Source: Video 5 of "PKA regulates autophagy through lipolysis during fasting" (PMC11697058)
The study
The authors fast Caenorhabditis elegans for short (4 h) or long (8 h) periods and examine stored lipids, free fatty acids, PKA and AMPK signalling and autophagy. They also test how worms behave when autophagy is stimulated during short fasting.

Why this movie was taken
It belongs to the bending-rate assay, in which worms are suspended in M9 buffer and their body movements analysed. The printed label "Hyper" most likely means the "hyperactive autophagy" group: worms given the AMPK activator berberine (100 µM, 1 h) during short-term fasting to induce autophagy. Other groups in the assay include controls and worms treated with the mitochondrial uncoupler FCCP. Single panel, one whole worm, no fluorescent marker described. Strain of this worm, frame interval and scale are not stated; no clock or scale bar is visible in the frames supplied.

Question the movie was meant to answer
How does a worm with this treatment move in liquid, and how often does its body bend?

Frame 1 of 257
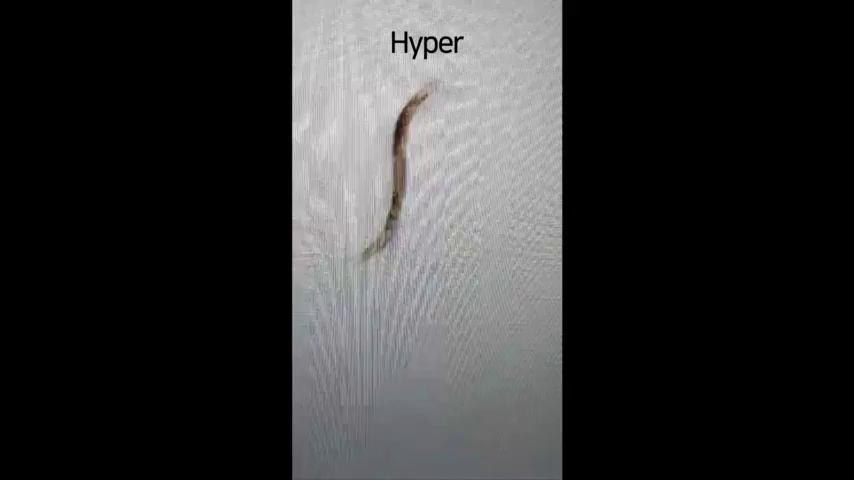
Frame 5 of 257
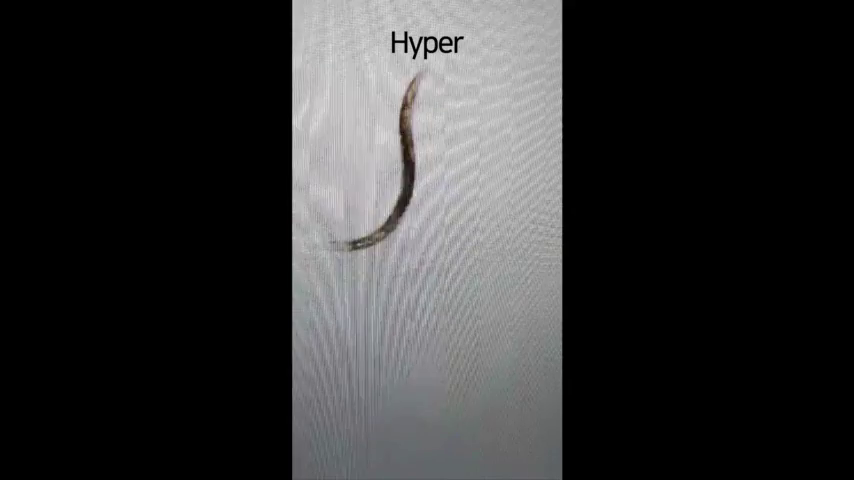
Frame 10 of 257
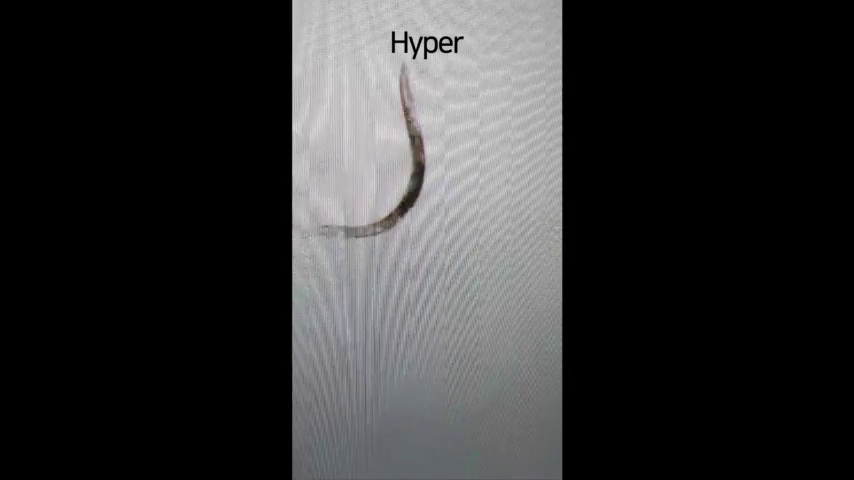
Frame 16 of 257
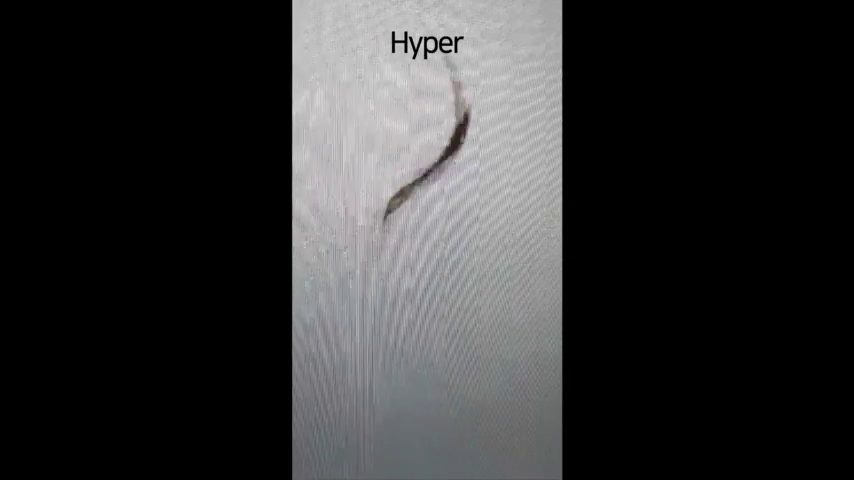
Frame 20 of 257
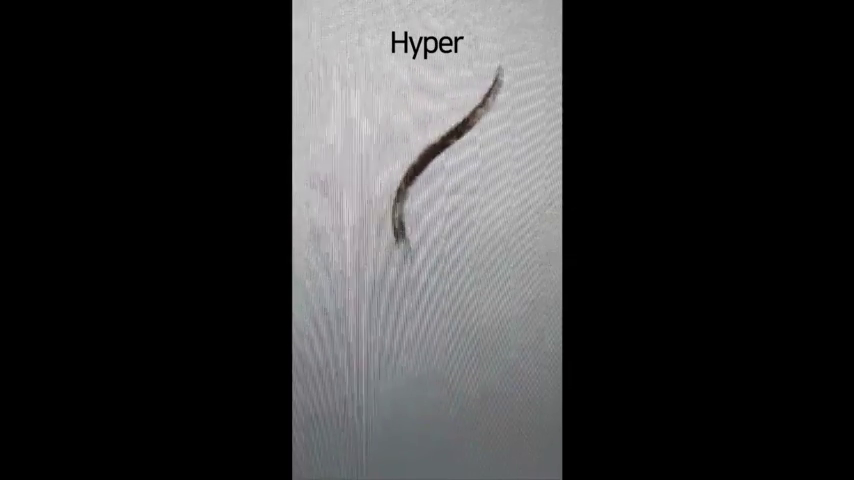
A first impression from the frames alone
Slow rhythm with intact, complete bending waves. The frames and the kymograph show a stable cycle of about 20 frames. Kymograph peaks fall near frames 22, 43, 64, 82, 102 and 122, and every bend crosses the whole body. The earlier notes put the companion control worm at about 11.5 frames per cycle; I cannot recheck that here. If the frame timing is equal, the rhythm is slower without loss of wave propagation. A general energy failure might be expected to give pauses, fading bends or incomplete waves. This pattern instead suggests (inference) a lower setting of the rhythm generator or of neuromuscular drive. AMPK activation could do this as an energy-saving state, or berberine could act on mitochondria or nerve independently of autophagy. A simple difference between worms is also possible.

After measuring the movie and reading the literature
Berberine-treated worm swims slowly but bends fully
In single example films, a fasted worm given berberine beats at little more than half the rate of its fasted companion while its bends still run along the whole body, whereas a worm given a strong mitochondrial uncoupler starts bends that almost never reach its tail.

What could not be tested comes first. The films hold one worm per condition, no clock, and the film that should decide the cause (FCCP 1 uM, which matches berberine in bend count) was beyond the opening limit. No ATP measure after berberine, aak-2 bending group or atg-5 RNAi worm without berberine was found. The cause of the slowing is therefore open.

What is seen is clear. The Hyper worm makes 12 even strokes with a period of about 20.9 frames, the same along the body and without fatigue. Of 22 bends, 21 could be followed to the tail region, and depth there is 95% of that at the leading end. The fasted companion (DR) cycles every 11.5 frames with 39 of 39 waves complete and a similar wavelength. Its head could not be identified with certainty, which affects its end-to-end ratio but not its rate. The atg-5 RNAi worm on the same treatment is between them at 16.4 frames, 29 of 29 complete; this is only a partial return, whereas the paper's group mean returns fully. All four films share a repeat-frame pattern, so final export did not create the difference; earlier capture speed is unknown.

The worm on 10 uM FCCP shows what failure looks like. Its head keeps bending, but 1 of 22 bends reaches the tail region and depth there is 12% of that at the head. The completeness score used one threshold, though the failure is also visible by eye. Against a clean separation, its head too is slow: a median of 18 frames, much nearer Hyper than DR. Uncoupling may thus slow the rhythm as well as break the wave, and a mild energy shortage in the berberine worm could slow it without breaking it.

The source paper already reports the slowing, with ten worms per group: about 19 bends per 20 s against 28.5, restored to about 29 by atg-5 RNAi (Fig. 6D, read by eye). In what I read and viewed, it gives counts only and sets berberine beside FCCP. CeleST already separates wave rate from attenuation and finds in ageing worms a large fall in the first with little change in the second. Loss of aak-2 also slows worms, against a simple AMPK brake.

What is left as new is narrow: in one worm each, berberine slows complete waves while strong uncoupling loses them before the tail. It is a modest lead, testable by scoring rate and attenuation separately across worms.

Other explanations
1. Mild energy shortage from berberine (about 40%). For: FCCP 1 uM gives nearly the same count (20 v 19 per 20 s, Fig. 6D); the 10 uM FCCP head is also slow (median 18 frames). Against: 10 uM FCCP breaks waves (1 of 22 complete) and Hyper does not (21 of 22); atg-5 RNAi restores the count. A mild dose may be slow yet complete; not tested.
2. Difference between worms or choice of example (about 15% as the whole cause). For: n=1; Fig. 6D ranges overlap (lowest controls 19-20, highest HA about 27). Against: group means, n=10.
3. Different capture speed before export (about 10%). For: no clock; at an assumed 30 fps the films give about 29 (Hyper) and 52 (DR) cycles per 20 s, above the plotted maxima of 27 and 35. Against: same canvas, similar length and repeat pattern in all four.
4. Head and tail confused. For rate: irrelevant, since the period is the same at all positions. For the ratio: open in DR; Hyper, atg-5 and FCCP heads were assigned from the pale end.
5. AMPK as a brake in nerve: untested. PMC4055570 finds that loss of aak-2 also slows worms, which speaks against a simple brake.

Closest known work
Nearest: PMC11697058 (source; passages and Fig. 6 opened) reports the same fall in bend count. Left as new: wave completeness, and the contrast with 10 uM FCCP, one worm each.
PMC4102393 CeleST (opened): separates wave initiation rate from attenuation; with age the first falls largely and the second changes relatively little. So slow, complete swimming is a known kind. Differs in cause (age).
PMC4055570 (opened): aak-2 loss lowers body bends off food, neuronal aak-2 rescues; opposite manipulation, on agar.
PMC5780042 (opened): several rhythm generators along the body; body regions can be uncoupled. No metabolic drug in the passages read.
PMC6662967 (opened): antimycin A causes paralysis, muscle damage and ATP loss; no wave analysis in the passages read.
Not opened, search entries only: PMC4277086, PMC8560089, PMC4114874. My searches returned no paper on berberine and worm swimming waveform.

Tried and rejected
Fatigue: rejected (20.6 v 20.5 frames). Repeated frames as the cause: rejected. Lower amplitude or longer wavelength in Hyper than DR: not found. Higher end-to-end ratio in Hyper (0.95 v 0.71 DR, 0.59 atg-5): measured but not claimed, because pale or blurred ends, smoothing and the uncertain DR head bias it. Absolute Hz: not claimed. FCCP FFT period (75-100 frames) reflects slow posture shifts, so head peaks were used. My first draft said that FCCP left the head pace intact; withdrawn, as its head is slower than DR. It also called head/tail confusion excluded; withdrawn for DR. Threshold sensitivity of the completeness score was not run. Fixed-background segmentation failed on moire and was replaced. Two movie opens went on pumping films; the folder other2 was on disk, but beyond a listing and one frame's shape I did not use it, since the limit was reached.

